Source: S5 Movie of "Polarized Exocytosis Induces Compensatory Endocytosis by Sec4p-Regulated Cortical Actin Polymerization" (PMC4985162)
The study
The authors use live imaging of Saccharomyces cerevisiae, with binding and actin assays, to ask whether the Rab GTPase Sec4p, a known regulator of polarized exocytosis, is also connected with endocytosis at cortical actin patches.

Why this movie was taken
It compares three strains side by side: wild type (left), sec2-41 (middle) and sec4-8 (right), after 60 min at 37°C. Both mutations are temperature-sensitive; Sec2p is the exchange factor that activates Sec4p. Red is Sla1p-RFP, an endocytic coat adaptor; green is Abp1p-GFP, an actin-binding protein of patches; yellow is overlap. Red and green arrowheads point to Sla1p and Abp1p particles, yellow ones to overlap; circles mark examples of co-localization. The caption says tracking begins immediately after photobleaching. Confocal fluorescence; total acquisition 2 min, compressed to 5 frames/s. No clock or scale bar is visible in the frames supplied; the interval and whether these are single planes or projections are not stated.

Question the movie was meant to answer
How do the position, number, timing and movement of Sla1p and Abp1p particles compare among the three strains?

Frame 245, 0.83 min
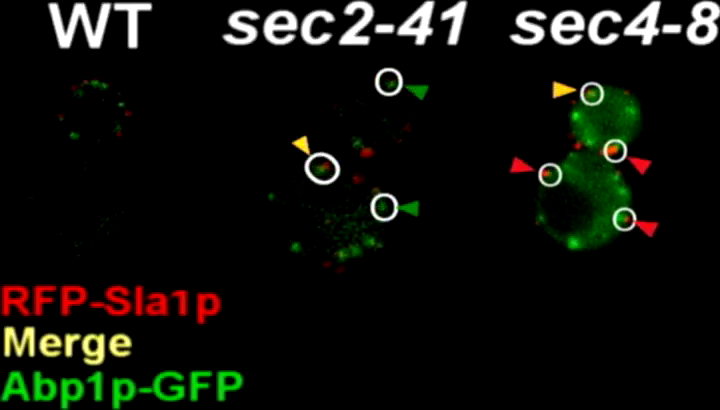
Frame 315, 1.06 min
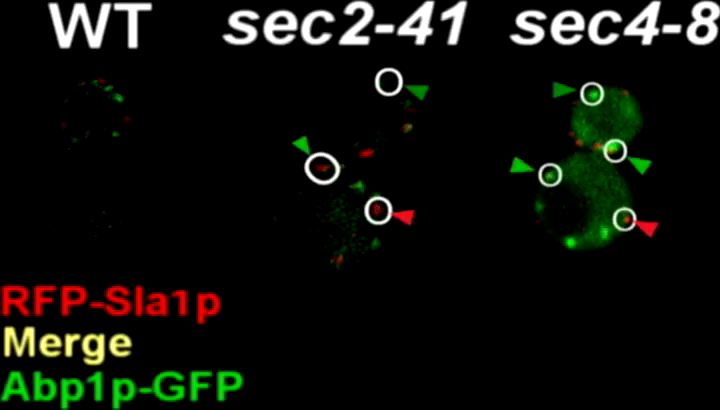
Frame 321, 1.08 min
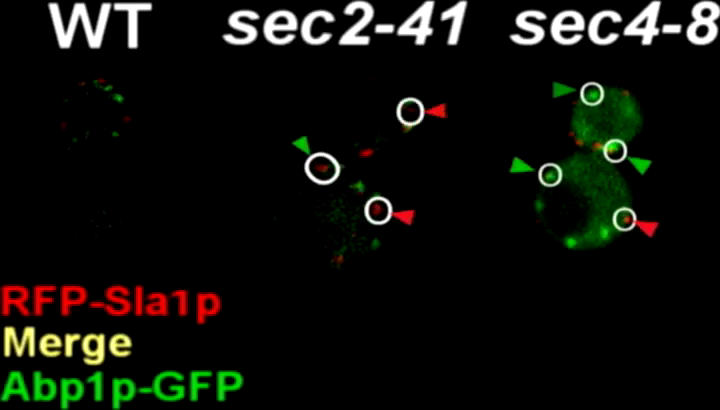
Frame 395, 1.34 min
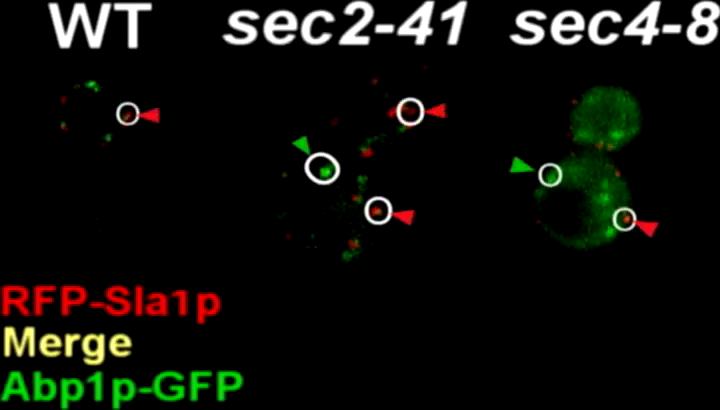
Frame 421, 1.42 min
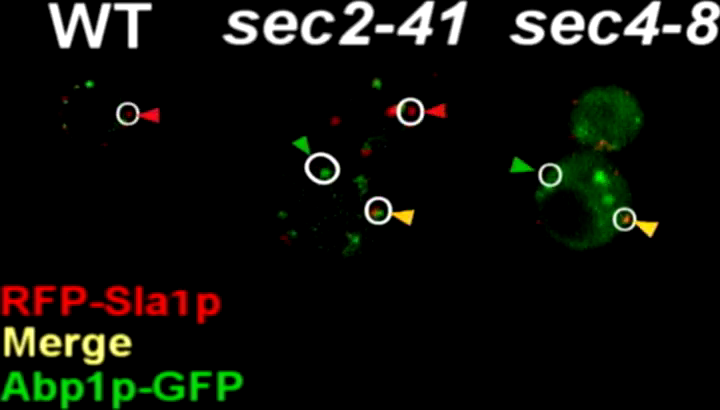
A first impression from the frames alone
An untracked sec2-41 site stays Sla1p-marked for about 50-55 s, as long as followed sec4-8 sites. Seen: a Sla1p spot appears here by about 0.74 min and marks nearly the same position until about 1.65 min, when it gains Abp1p and becomes mainly Abp1p by 1.71 min. Abp1p lies right beside it near 0.80-0.97 and 1.14-1.48 min without Sla1p being lost. The notes measured mostly circled sites and concluded that long Sla1p occupancy is clearest in sec4-8. This site shows sec2-41 can look the same, with the same actin-beside-an-unreleased-coat pattern. Inference: loss of the exchange factor and loss of the Rab may share one delay, more visible in sec4-8 partly through site choice. The Sla1p dims near 0.91-0.97 min, so two successive coats are possible.

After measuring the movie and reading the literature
One uncircled sec2-41 coat site lasts about 65 seconds
In one yeast cell lacking the activator of Sec4p, one unmarked endocytic coat spot stays at the cell surface for about a minute before a centred actin burst ends it, a slow-down that the authors had already measured and plotted for this mutant.

What cannot be tested here comes first: no other supplied movie has these mutants, there is no second coat marker, and the original stacks are not available. Everything below concerns one site in one sec2-41 cell.

At an endocytic site in yeast, Sla1p gathers as part of the coat, actin (seen by Abp1p) then assembles, and the coat moves inward and disappears. The first reader saw an uncircled Sla1p spot that seemed to wait almost a minute with actin beside it, and suggested that losing the exchange factor Sec2p can look like losing the Rab Sec4p.

The spot is real. It lasts from about 38 to 103 s, or 59 to 70 s over most detection thresholds, though it breaks up at the highest. It is the only one of 35 sec2-41 tracks to pass 60 s. It keeps its place to within about 1-2 px and then shifts about 4 px as Abp1p rises on it and Sla1p is lost. Its Sla1p oscillates two-fold but keeps at least 42% of maximum, so the reader's proposed refutation, a drop to background near 0.91-0.97 min, does not occur.

Some measurements go against one quiet coat. A compact actin spot appears 4-5 px away at 75-77 s, just as Sla1p dips most, and Sla1p then regrows fully. Successive coats closer than the optical limit remain possible, at somewhat over one in four. Yet dips of this depth are common: 7 of 10 other long sites dip lower, including a circled sec4-8 site that falls to 17% and may not be one coat itself. Across the whole period Sla1p and nearby actin are uncorrelated.

The source paper already reports the effect. Its text says Sla1p lifetime is disrupted in sec2-41; Fig 2A shows a long sec2-41 coat ended by one late actin burst; Fig 2B plots sec2-41 lifetimes up to about 74 s, with a mean near 41 s against 32 s in sec4-8 and 20 s in wild type, read by eye. The shared delay is therefore supported by their population, while the premise that it is clearest in sec4-8 is not. My single-cell tracking ranks sec4-8 slightly higher, against Fig 2B, but cannot settle the order.

The neck-side position is a further caution: a later study excluded the neck because its sites are too crowded, and the authors excluded crossing particles. What is left as new is only the fluctuation of one spot. Cause and mechanism are untested here. The finding is sound but ordinary.

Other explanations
(1) Two or more successive coats closer than the microscope separates, about 28%. FOR: maxima at 49, 63, 81 and 95 s; each interval would be a normal lifetime; the Abp1p spot at 75-77 s at the deepest dip, then full Sla1p regrowth (1.00 of maximum). AGAINST: no dip reaches background, and the Abp1p is off-centre. Dips this deep are common: in 10 other long sites interior min/max runs from 0.17 to 0.65, and 7 of the 10 dip lower than this site (0.42). That cuts both ways: it makes the dips ordinary, but some of those sites may be successive coats too. (2) Neighbouring patches or neck crowding supply the flanking Abp1p: likely for the 46-55 s signal, whose brightest green is 13-14 px away, and compatible with the main reading. The paper warns that sequential exposures can make particles look juxtaposed. (3) Display, focus or repeated-frame artefact, about 7%: repeats are uniform and the site does not follow the rest of the cell, but focal depth cannot be checked.

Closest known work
Nearest: PMC4985162 (source, opened): same strains, markers, temperature and lifetime effect; left over as new is only the description of one uncircled site and its fluctuations. PMC11451990 (opened in part): wild-type Sla1p lifetimes about 25-28 s with about 20% variation; excludes the bud neck as too crowded to separate sites. PMC9934678 (opened in part): redirects Sec4p activation; the passages returned held no sec2-41 Sla1p lifetimes. PMC2731173 (abstract only): clathrin plaques versus pits, a loose resemblance.

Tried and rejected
First all-spot tracking was contaminated by labels and arrowheads; its strain totals were discarded. A check masks them better, though remnants may persist: complete tracks average 12.3 s in wild type (n=12), 19.9 s in sec2-41 (n=24), 23.1 s in sec4-8 (n=20); tracks of 30 s or more are 5%, 23% and 34% (of 19, 35 and 29). This ranking goes against Fig 2B and against my statement that the delay is larger in sec2-41; with one cell per strain, a dimming wild type and fragmented tracks, it cannot settle the order. At threshold 25 one sec2-41 track reached 84 s; it was not identified. A link between Sla1p dips and nearby Abp1p was tested at this site and not found; in the same test at 10 other long sites it was mixed (r from -0.72 to 0.53). Searches for successive endocytosis at one yeast site gave no direct match.

